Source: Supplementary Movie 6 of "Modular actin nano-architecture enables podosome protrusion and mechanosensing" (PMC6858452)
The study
The authors use microscopy of primary human dendritic cells, grown from blood monocytes, to ask how actin is organised in podosomes (small actin-rich protrusions, with a core about 0.5-0.7 µm wide, that cells use to probe and invade their surroundings), and whether substrate stiffness affects them.

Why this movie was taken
It is part of a gelatin degradation assay. Cells expressing Lifeact-GFP (green, labels filamentous actin, including podosome cores) sit on stiff silicone (PDMS, about 800 kPa) coated with rhodamine-labelled gelatin (magenta; local loss of signal is read as loss of gelatin). The top panel shows magenta alone; the bottom panel shows the same field with green added. Widefield epifluorescence, live at 37 °C, one image every 5 min; the printed clock runs from 5 to 525 min (105 frames). A bar is drawn under the clock, but its length is not stated. Bright magenta patches are not explained in the paper.

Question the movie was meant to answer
Does the gelatin layer change over time around a living dendritic cell on a stiff substrate, and if so, where relative to its actin structures?

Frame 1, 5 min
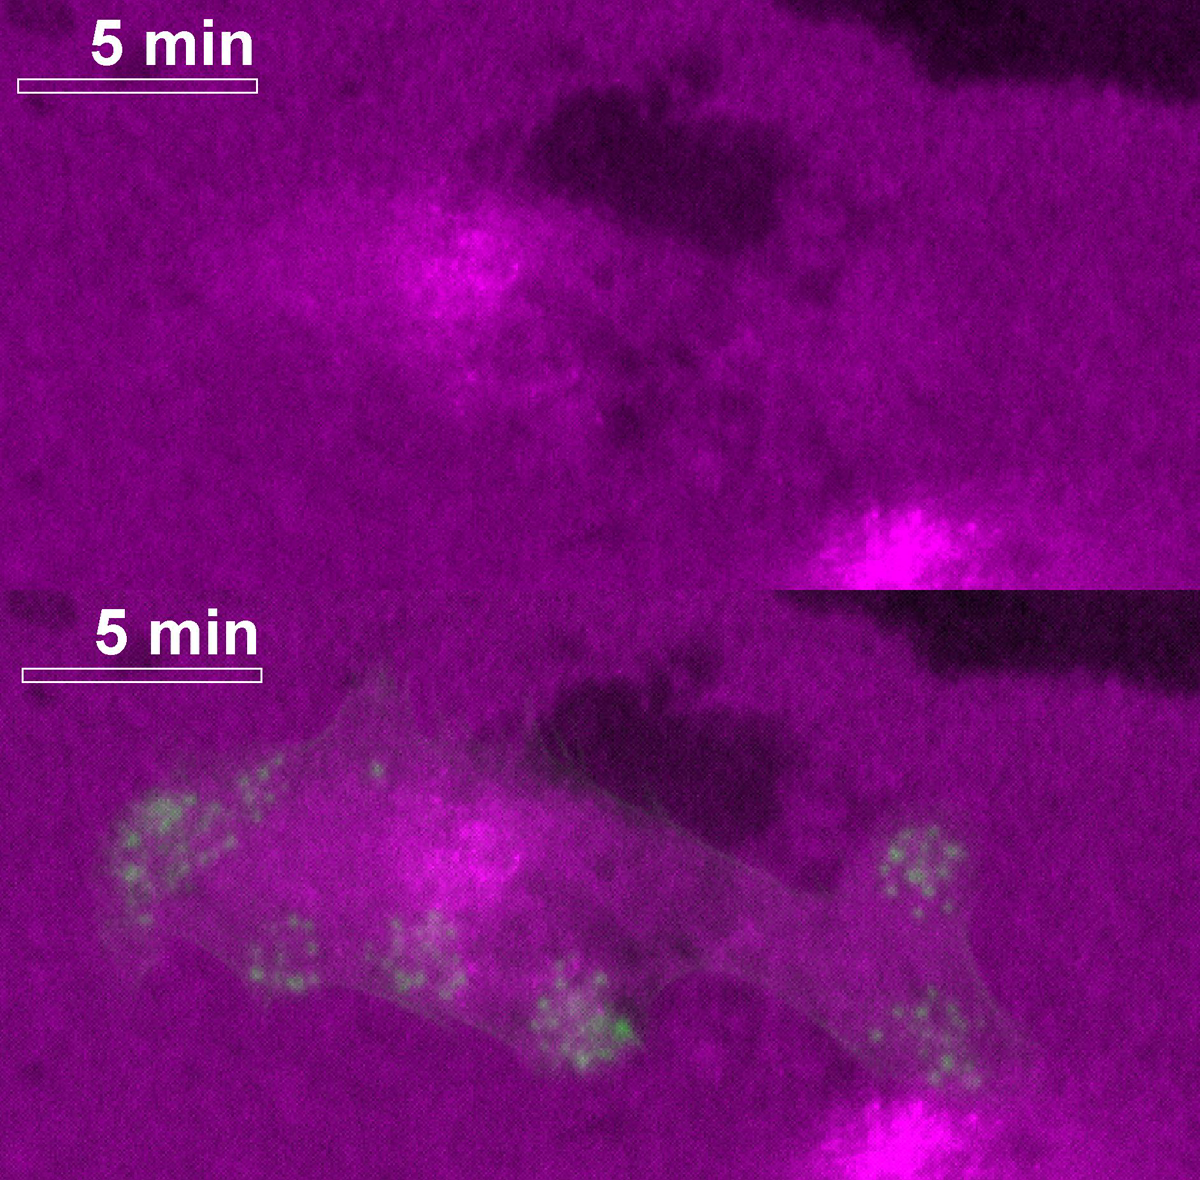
This dendritic cell is already well spread and has gathered its podosomes into several separate clusters, mostly along its margins. Lifeact marks each podosome core as a bright dot of filamentous actin. In work on podosomes generally, branched actin polymerisation pushes the core against the substrate while a surrounding ring of integrins and adaptor proteins, linked to the core by actomyosin filaments, anchors it. Podosomes can also deliver matrix metalloproteases such as MT1-MMP, which cut gelatin. The stiff PDMS beneath cannot be digested, so the assay asks whether the thin gelatin coat disappears, and whether it does so beneath these clusters.

The gelatin is still largely continuous, including under most podosome clusters. A large gap lies along one cell margin, another sits away from the cell, and small dim patches lie beneath the cell. The deepest of these, at about three quarters of the open-coat signal, is at the edge of a lower-margin cluster, beside its brightest actin; others lie inward of it, away from podosomes. These gaps predate the recording, so they could be earlier digestion or coating defects; one frame cannot tell. The concentrated gelatin signal within the cell's outline, partly granular, is probably material taken up into vesicles near the nucleus. The similar patch below the cell has no Lifeact outline and may belong to a non-expressing neighbour. New loss must be judged against this starting pattern.

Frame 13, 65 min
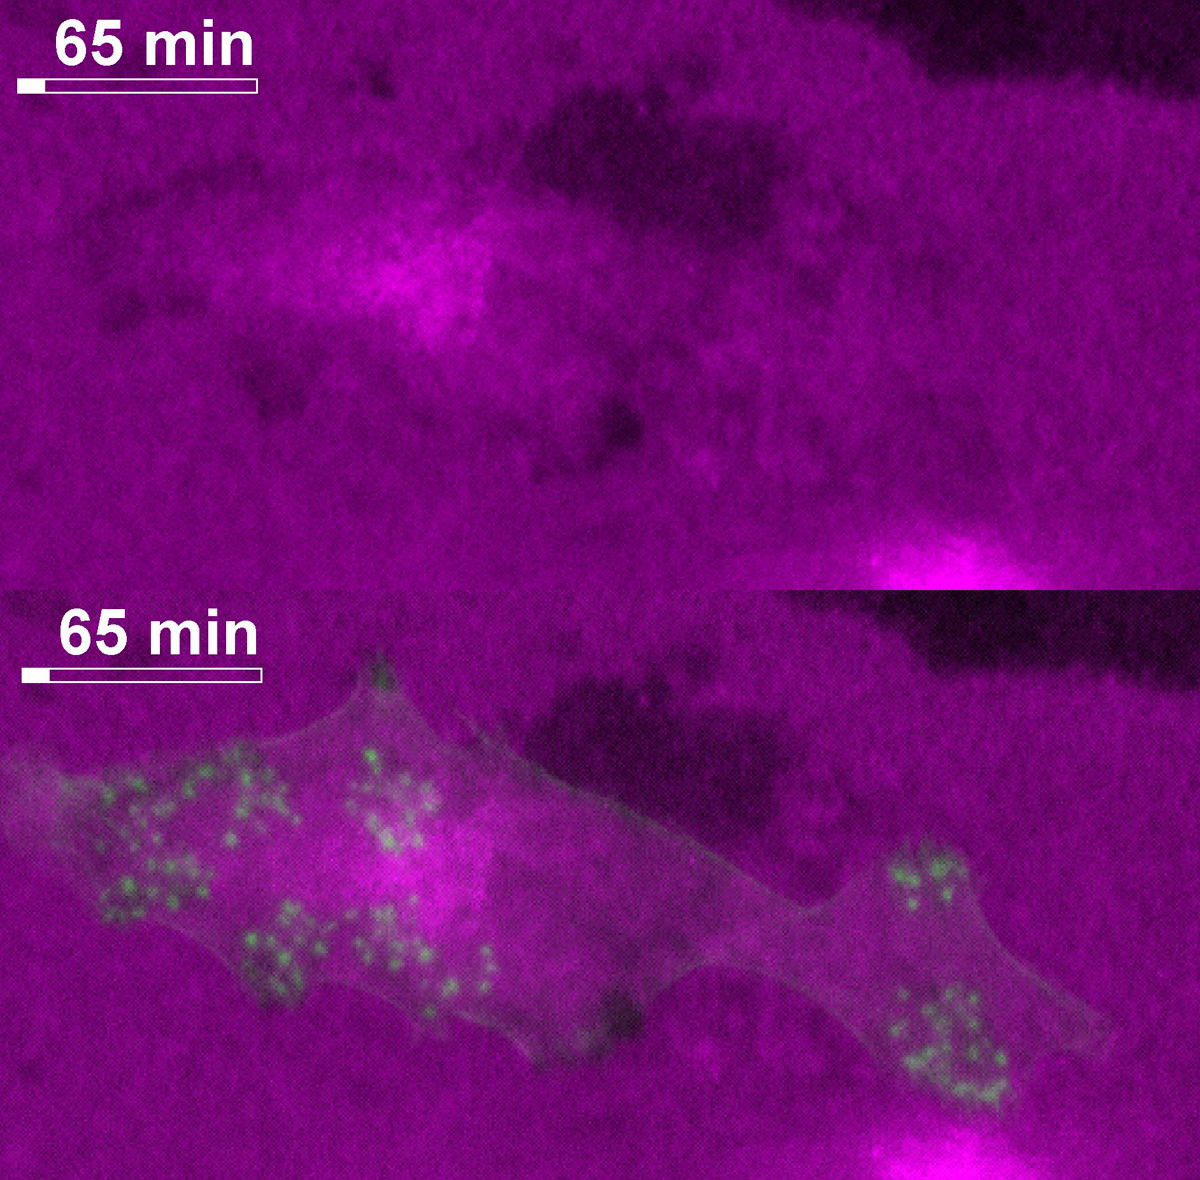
The cell is now thinning the gelatin along its margins, both beneath podosomes and where it has just lost them, while it keeps rebuilding its clusters. By about 55 min, new dim patches have appeared under the broad cluster at one end of the cell and under the outer part of the neighbouring lower-margin cluster, which keeps about 82% of the open-coat signal at 65 min. Photobleaching would not favour these sites. The delay under a persistent cluster suits cumulative proteolysis, though proteases are not labelled.

One lower-margin cluster dissolves between about 25 and 45 min, while another grows from a single core beside the perinuclear patch. Gelatin keeps disappearing where the dissolving cluster stood. The dark hole at its edge, where its actin was brightest, deepens from about 74% to 57%, and the margin next to it falls from about 95% at 35 min to 82% at 65 min, although no cores are left there from 45 min. Diffuse actin lingers. Another spot, dimming since about 25-35 min, lies under a pointed, podosome-free tip. Podosomes above are therefore not needed for loss to continue. Protease left at the membrane, contractile pulling or another adhesion could act there; in retinal pigment epithelial cells, peripheral focal adhesions degrade gelatin (PMC6706427).

The large gap barely changes, so it is probably older damage. The neighbouring gelatin-rich patch moves, supporting a cellular origin.

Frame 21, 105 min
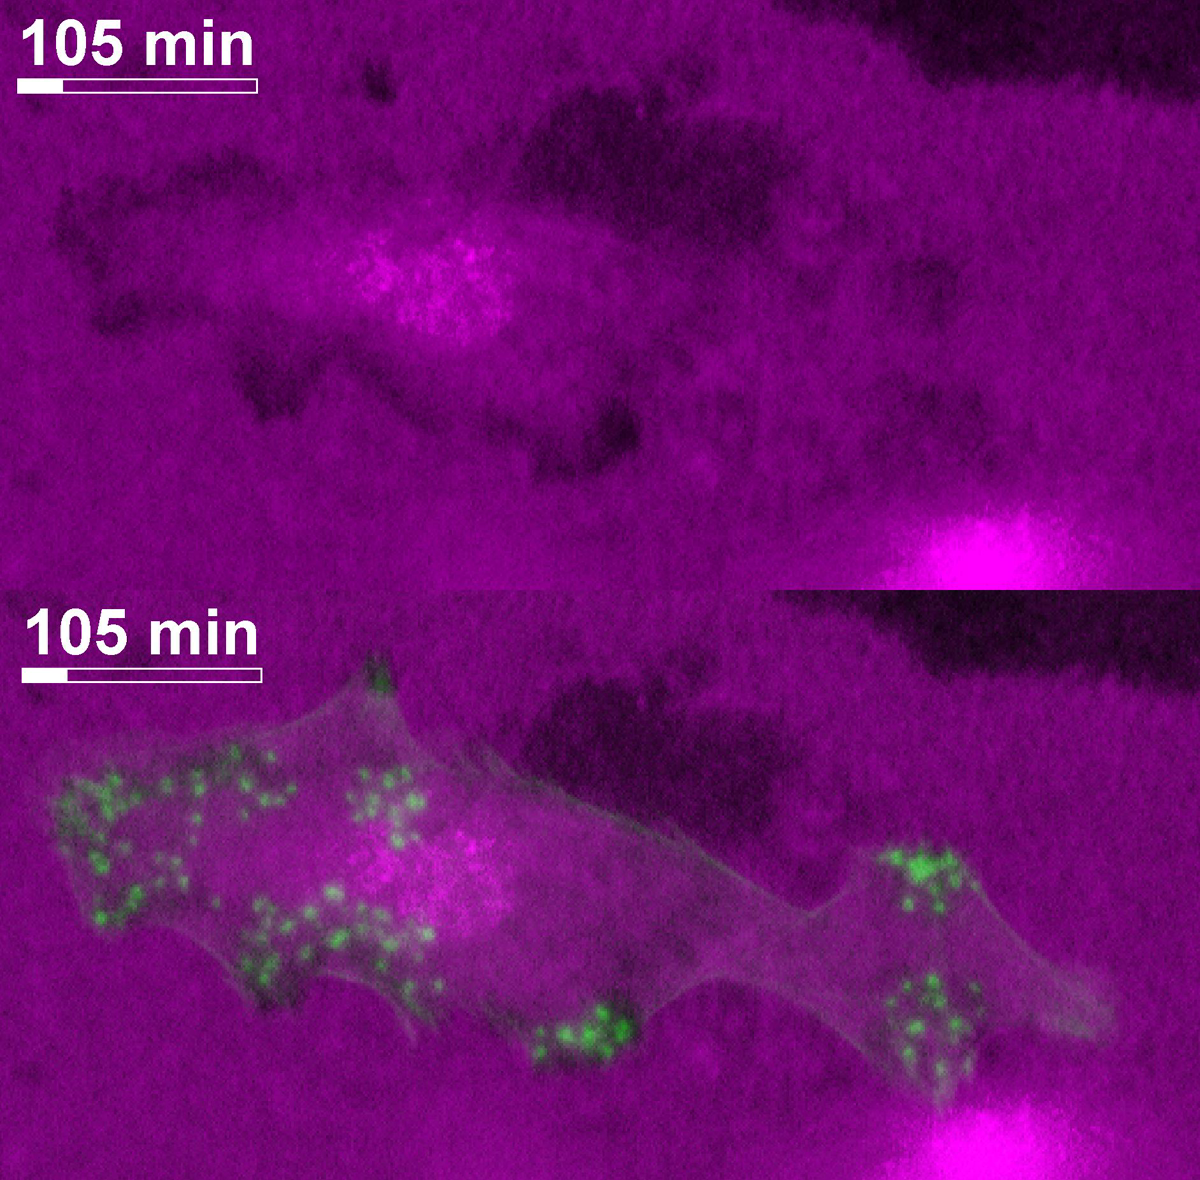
The dendritic cell is reusing an adhesion site it had abandoned, after most of the gelatin loss measured beside the dark hole there had already happened. A single core appears by 75 min at the lower margin where a cluster had dissolved. More cores join it, forming a compact group that reaches the dark hole by 90-105 min. Gelatin at this margin was already down to about 75% of the open coat when the first core returned and falls only to about 69% by 105 min, so the new cores follow the loss more than they cause it. Other work describes membrane islets of MT1-MMP that persist after a podosome dissolves and mark where it re-forms (cited in PMC6401089); such an islet could explain both the core-free loss and the return, but nothing here reports it. The podosome-free tip deepens its own hole to about half the open-coat signal, so contractile removal or digestion at another adhesion remains possible.

At the broad end, the cell withdraws a thin protrusion by about 80 min and its podosomes gather near the new edge, where gelatin then dims. Two lower-margin clusters join into a band above an arc of loss. Fainter loss becomes clear under both clusters at the far end from about 85-90 min, probably as cleavage accumulates.

The cluster beside the nucleus shows no clear hole, but glow from the perinuclear gelatin could hide one. That patch looks more granular, consistent with vesicles, though focus may contribute.

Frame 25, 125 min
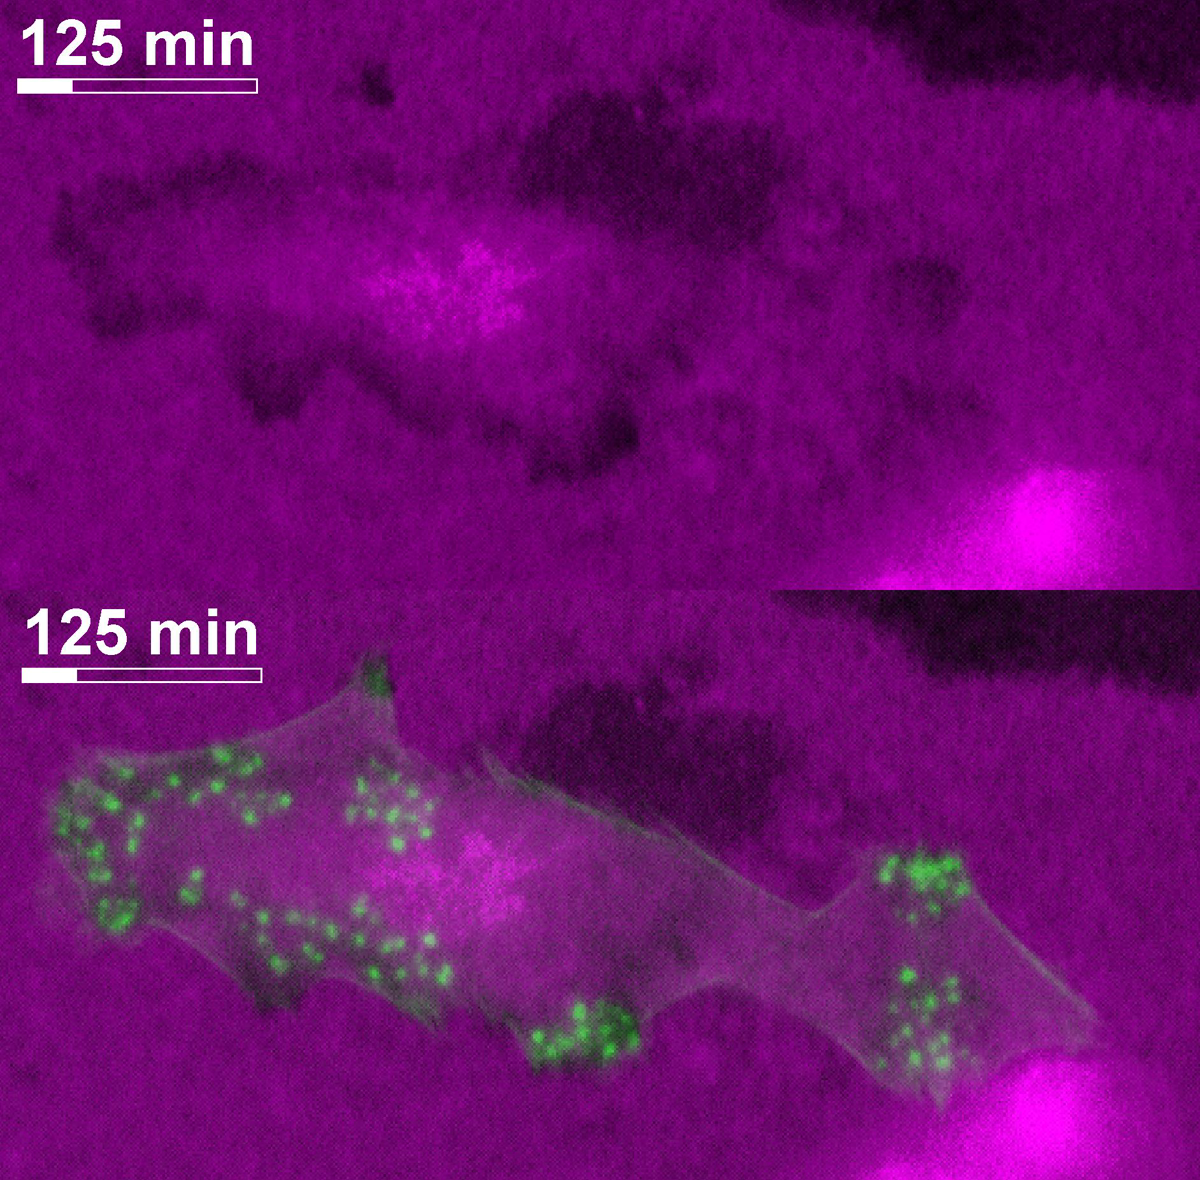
The cell keeps its podosome clusters in roughly the same territories but rearranges the cores within them, and the gelatin layer records more than their present positions. In the lower-margin band, most cores shift inward and toward the nucleus, yet the older hole at the margin stays dark. Its outermost part even keeps thinning, from about 68% of the open-coat signal at 95 min to 62% at 125 min, with hardly a core above it. Persistence fits removal of gelatin better than brief displacement beneath active podosomes, and continued thinning suggests that something else at the margin takes part. Short actin streaks run to this edge; in this study's vinculin-labelled cells on stiff substrate, similar margins carry elongated vinculin plaques outside the podosomes, so focal adhesions are a candidate, though vinculin is not labelled here.

Loss also broadens under the cores at the lower corner of the broad end, and the patch beneath the upper far-end cluster becomes more distinct. A faint band now reaches the outer edge of the cluster beside the nucleus, possibly the first loss there. The reoccupied lower-margin site fills with more cores, although its hole hardly enlarges, so digestion need not keep pace with core number.

The gelatin-rich neighbour advances to the cell's far tip, where the blunt protrusion narrows to a point. Contact may have prompted this, but ordinary retraction could too. The neighbour's out-of-focus glow may hide loss under the lower far-end cluster.

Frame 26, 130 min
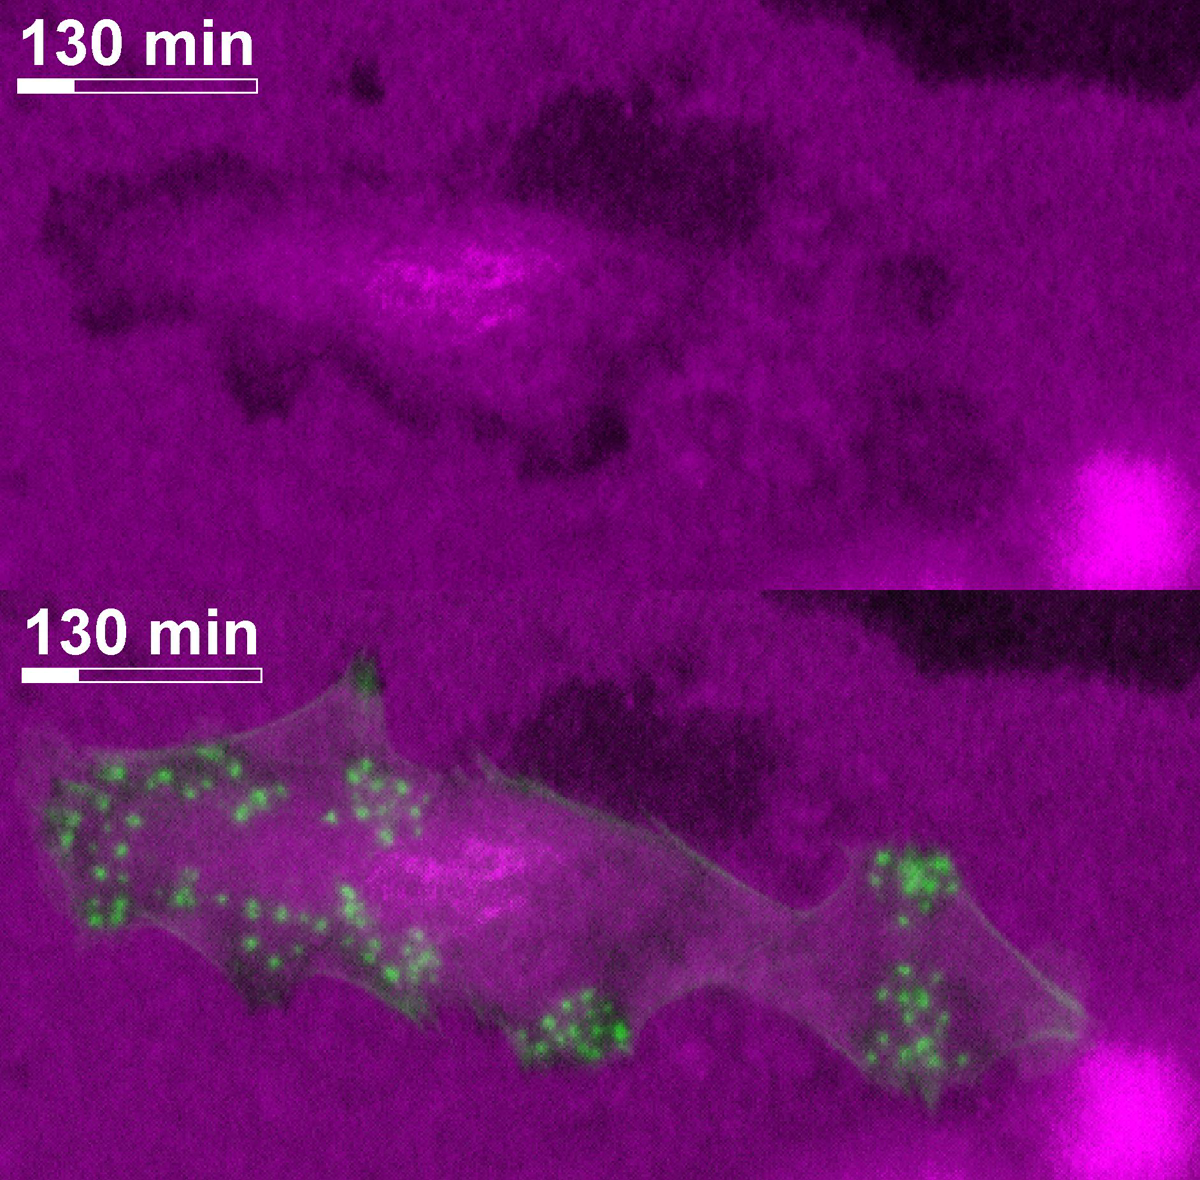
The gelatin-rich neighbour moves on past the dendritic cell's far tip, and a broad area of gelatin loss can now be seen beneath the lower far-end podosome cluster. Most of this loss was probably already there, hidden by the neighbour's glow as suspected, so its sudden appearance need not mean a burst of digestion within 5 min. The dim area lies under the cores but also reaches beyond them toward the tip, perhaps where podosomes stood earlier.

The dendritic cell stays anchored while its edges explore. Its far tip barely moves relative to the gelatin, but Lifeact strengthens there and a thin fringe appears around it; another faint veil spreads from the broad end. These are probably lamellipodia, and the fringe weakens the idea that contact is making the tip retract.

The reoccupied lower-margin cluster spreads its cores more evenly without clearly enlarging its hole. The perinuclear gelatin changes from grains to streaks, consistent with vesicles rearranging or a focus change.

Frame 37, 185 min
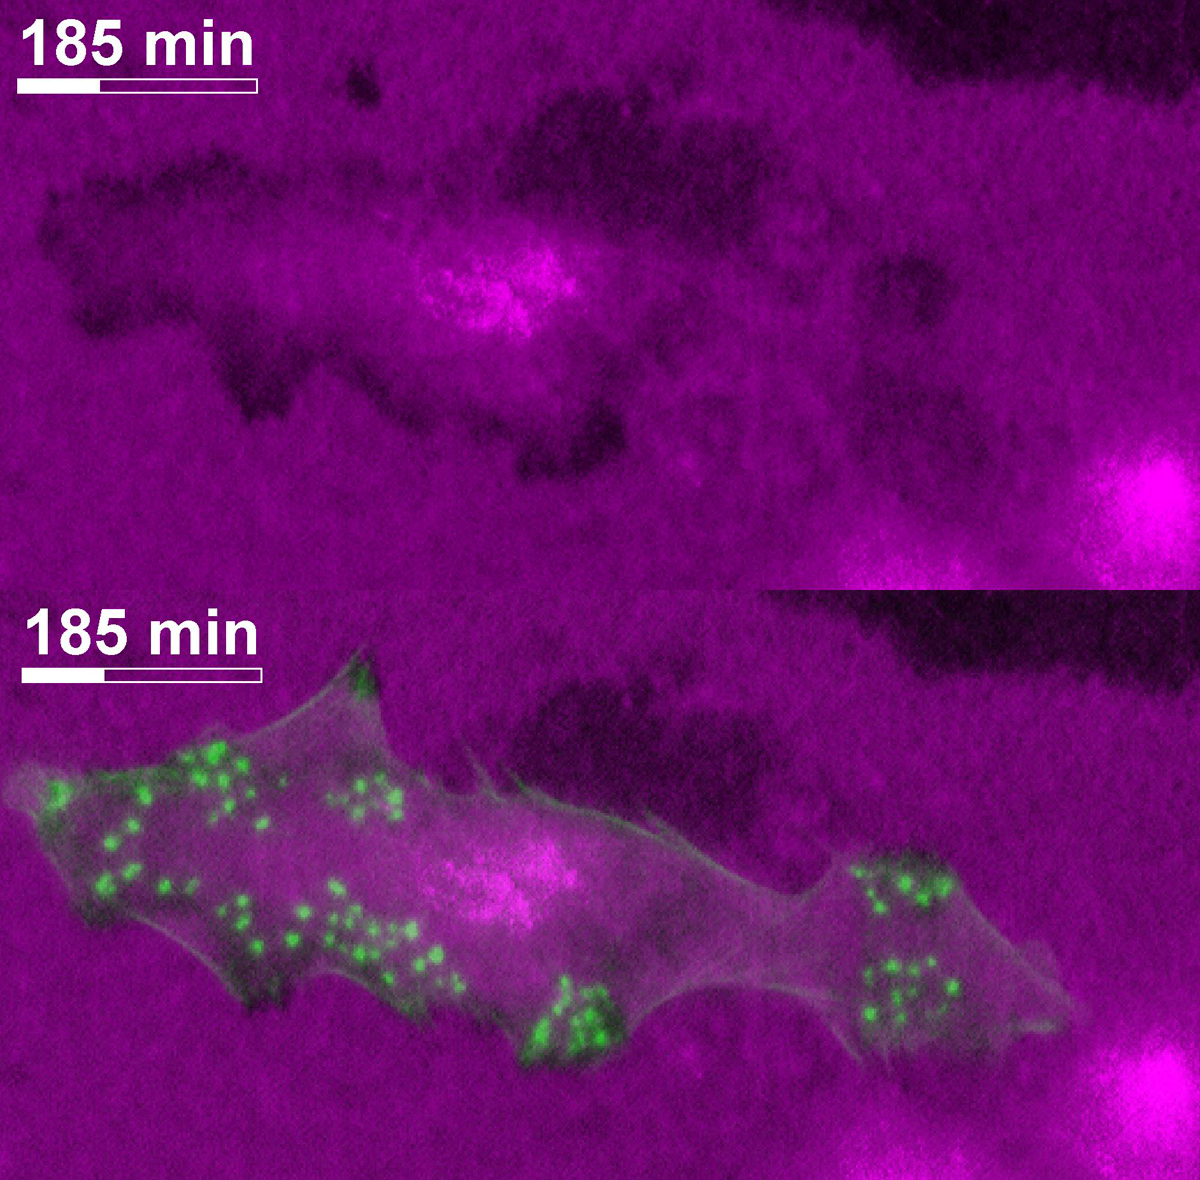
The dendritic cell keeps losing gelatin within established territories, and along the margin the loss goes on after the podosomes have left. At the lower corner of the broad end, cores move inward and leave a dark strip outside them. The outer lower-margin hole deepens from about 62% to 54% of the open-coat signal with almost no cores above it, and with the neighbouring arc of loss it forms a more continuous border. Podosomes probably helped to start these holes, but lingering protease, or adhesions linked to the streaked actin at this edge, would be needed to extend them. The reoccupied site's hole changes little.

At the far end, the compact upper cluster loosens and by 155-175 min lines up along the margin; gelatin loss beneath it widens on the nuclear side. The lower cluster withdraws its outermost cores, but the dim area beyond them persists, consistent with removal by earlier podosomes.

The far tip alternates between a thin veil (140, 165 min) and a narrow point (150, 175 min), probably cycles of lamellipodial protrusion and withdrawal. The neighbour lingers nearby rather than leaving, so a role for contact remains open. The broad end concentrates its protrusion into one small lobe. The perinuclear gelatin shifts toward the far end, probably as vesicles, perhaps with the nucleus, reposition.

